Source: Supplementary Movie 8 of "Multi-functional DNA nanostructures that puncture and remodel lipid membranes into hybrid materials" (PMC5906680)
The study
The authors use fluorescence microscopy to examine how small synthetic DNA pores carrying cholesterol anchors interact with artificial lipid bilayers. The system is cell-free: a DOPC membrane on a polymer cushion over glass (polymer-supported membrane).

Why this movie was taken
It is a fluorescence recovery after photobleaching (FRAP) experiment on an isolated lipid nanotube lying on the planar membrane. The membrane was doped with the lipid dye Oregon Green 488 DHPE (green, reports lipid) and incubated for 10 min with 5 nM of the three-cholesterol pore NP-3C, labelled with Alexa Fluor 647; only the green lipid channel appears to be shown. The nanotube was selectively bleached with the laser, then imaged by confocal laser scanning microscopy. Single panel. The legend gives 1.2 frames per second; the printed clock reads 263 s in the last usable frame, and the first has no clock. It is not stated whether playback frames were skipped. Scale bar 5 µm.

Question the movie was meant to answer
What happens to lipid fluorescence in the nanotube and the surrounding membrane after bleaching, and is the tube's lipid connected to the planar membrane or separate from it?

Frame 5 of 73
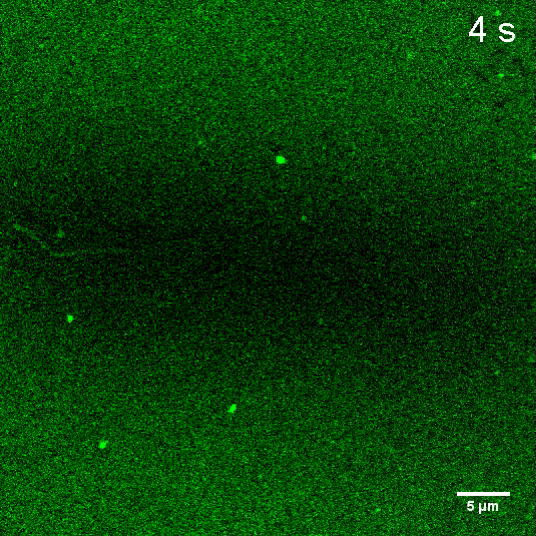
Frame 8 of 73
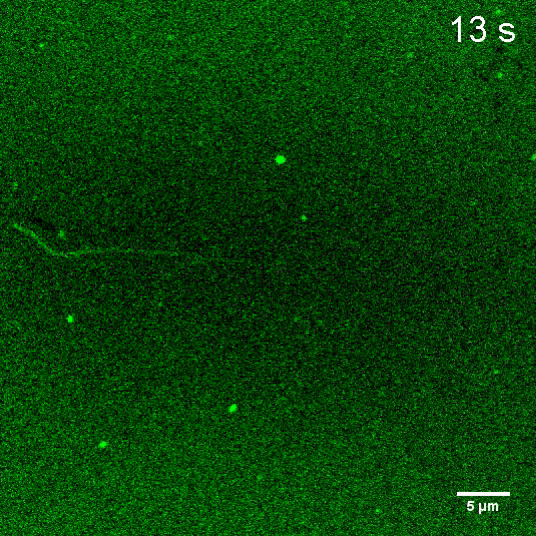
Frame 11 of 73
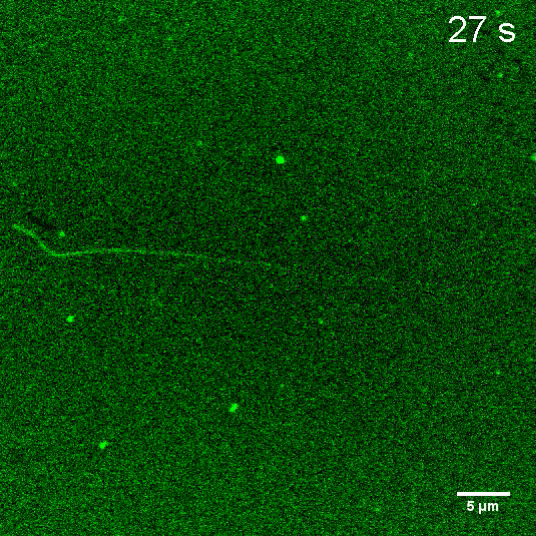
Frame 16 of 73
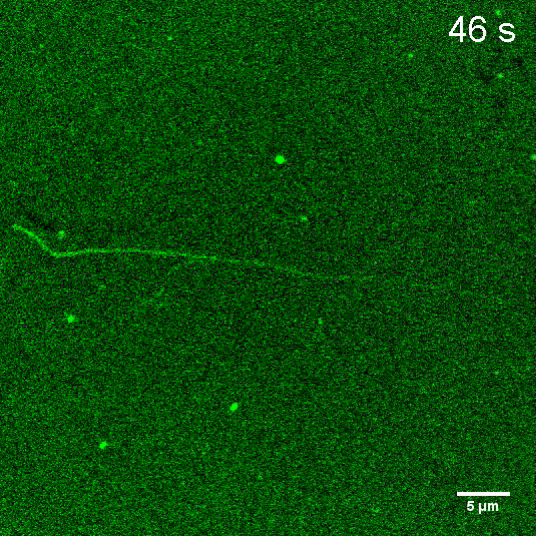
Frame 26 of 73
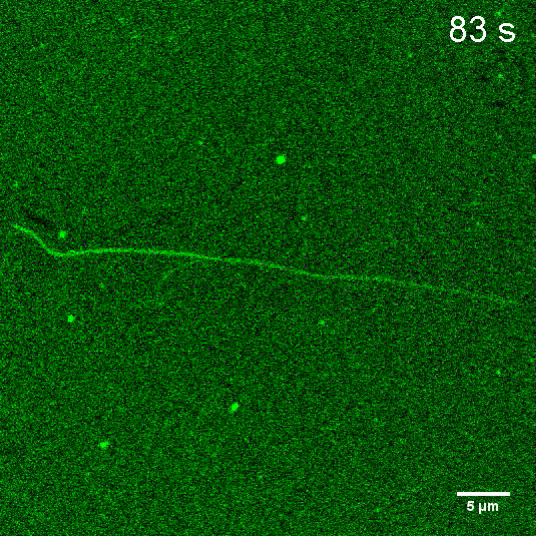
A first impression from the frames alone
The nanotube refills from one end only, while the plane beneath its dark half has already recovered. Frames: labelled lipid reappears first at the bent end (about 10 µm at 4 s) and advances to about 26 µm at 27 s, 35 µm at 46 s and almost the full 50 µm by 83 s. The tip lights last. At 46 s the last 10 µm has regained about a tenth of its signal, although the plane beneath is at about 70%. Knowledge: spreading as the square root of time is expected for lateral lipid diffusion. Inference: the wall is separate from the plane over most of its length, and the tube is open at or near one end and closed at the other. Tube and plane would then be both connected and separate, depending on position, which a whole-tube recovery curve would hide. Caveats: the bleached band is somewhat shallower at the bent end, and the bent end lies about 1 µm from the field edge, so unbleached tube outside could be the source.

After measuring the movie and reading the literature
Bleached lipid tube refills from one end
In the one tube filmed, fresh lipid appears first near the bent end after bleaching and takes minutes to reach the far tip, although the flat membrane beside the tip has mostly recovered within half a minute; the paper's supplementary kymograph already shows this.

This rests on one tube in one movie, and the decisive tests (a wider or 3D view of the bent end, bleaching parts of the tube) cannot be run from the file.

Seen: after the tube and a broad band of membrane around it were bleached, the flat membrane refilled quickly and the tube did not follow it. With the local plane subtracted, the tube returned first at the bent end (0.35 of pre-bleach at 4-5 s) with nothing beyond about 15 µm. At 46 s the last 10 µm had regained 0.04-0.10, beside a plane at 0.72-0.76. Half-times rise along the tube from 9 to 106 s; for the plane they are 9-18 s everywhere. The far plane was bleached less deeply than the middle, so bleach depth does not explain the late tip, and duplicates, saturation and clipping do not create the gradient. The observation is confirmed, except that the front does not follow a clean square root of time (slope 0.76).

Inferred: lipid enters within the first few µm of the bent end and diffuses along the wall. This fits far better than free exchange along the whole wall, two open ends or entry at the tip. The reader's stronger version, one open end and one closed end with a separate wall between, is only partly supported. With a single source, far contacts and far-wall exchange fit to zero for either background side. But three results count against certainty. A second contact near 13-15 µm appears or vanishes with the background side, where small side filaments lie. A reservoir of unbleached tube beyond the bent end fits slightly better in every version, although no continuation is visible. When either is allowed, weak far exchange of about 0.004 per s can be preferred, and the estimate of lipid mobility in the tube drops from 9 to 2-6 µm²/s. So the far half exchanges little or nothing, but 'sealed', 'exactly one opening' and 'faster than the plane' (about 3.5-4 µm²/s) are not shown. Neither junction, nor any role of the DNA pores in making it, was tested.

The paper already displays the effect for this tube: Supplementary Fig. 8c,d gives recovery at 0.5, 19 and 47 µm and a kymograph with the front leaving the bent end. The text reports sparse contact points, and the reply to reviewers connections at only a few sites and one tube that never recovered. The reader's remark that a whole-tube curve would hide this does not apply. The other tube figures viewed do not show lipid recovery. What remains is a plane-subtracted comparison and a rough upper limit on exchange: a small refinement of a published result.

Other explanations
1. Wall exchanges freely with the plane everywhere: rejected; 0.02 or less. Weak exchange (time constant about 4 min) on top of an end source is not excluded.

2. Gradient of bleach depth: the bent-end head start is already in the model's initial profile, and the plane at the tip recovers faster than at mid-tube while the tube tip lags; 0.03 as main cause.

3. Unbleached tube beyond the bent end feeds it: fits better than the local plane in every background choice (BIC -5982 against -5925 both sides; -6013 against -5904 side A; -4688 against -4679 side B). Against it: no in-focus continuation in the 1.3 µm to the field edge (late maxima 98-103 against 136-210 on the tube), and the bent end starts no brighter than the plane beside it (both 0.18). Probability 0.3. It keeps one-ended filling but moves the contact with the plane elsewhere.

4. Two or more contacts within the first 20 µm: a contact at 13-15 µm improves BIC by 100-109 (both sides) and 54-84 (side B) but not at all with side A; without the 10-20 µm data by 29-35 (both), 25-29 (B), 0 (A). Side filaments contaminate side B there (its rms is 0.146 against 0.088 for A). Probability 0.3.

5. Saturation, duplicates, clipping, focus: below 0.02 as cause of the gradient.

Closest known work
Nearest, opened: PMC5906680 (source). Same movie, plotted as position-resolved curves and kymograph, read as sparse contacts. Left as new: plane subtraction, comparison of source positions, and an upper limit on far-half exchange.

PMC9687397 (opened at the bleaching passages): tubules on supported bilayers bleached to test connectivity; small tubules recover as far as the flat membrane. Same test; no profile along a tube, and long tubules left out of the analysis.

PMC3879231 (opened at diffusion passages): dopamine diffusion through nanotubes to measure radius; not lipid bleaching.

PMC5449062 (abstract only): bilayer D 5.9 and 7.2 µm²/s on a polymer cushion.

PMC3211838 (abstract only): bilayer-nanotube junction mechanics, no bleaching in the abstract.

Ten title-and-abstract searches of open papers found no other one-ended profile on a supported membrane; that is a limited search. Diffusion along a membrane tube from an open end is established knowledge.

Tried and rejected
Rejected: uniform free wall exchange, both ends open, right end only.

Went against my first reading: far half strictly sealed, and tube lipid twice as mobile as the plane. Both depend on assuming a single strong source. Joint models with a 13 µm contact or outside reservoir allow weak far exchange and D of 2-6. The far-wall bootstrap gave zero throughout (D 8.4-10.2), but only under the one-source model.

Square-root front: slope 0.76, not used. Second contact near 13-15 µm: depends on background side. Reservoir beyond the end: slightly better fit, not visible. BIC differences assume independent residuals, so differences of a few tens are weak evidence.

The legend's 1.2 fps would change absolute rates about 5.5-fold. A check's printed times are wrong, because its duplicate filter missed most duplicates; numbers quoted from it use frame-matched times. Movies 7 and 9 show single-molecule DNA-pore tracking, no lipid recovery.

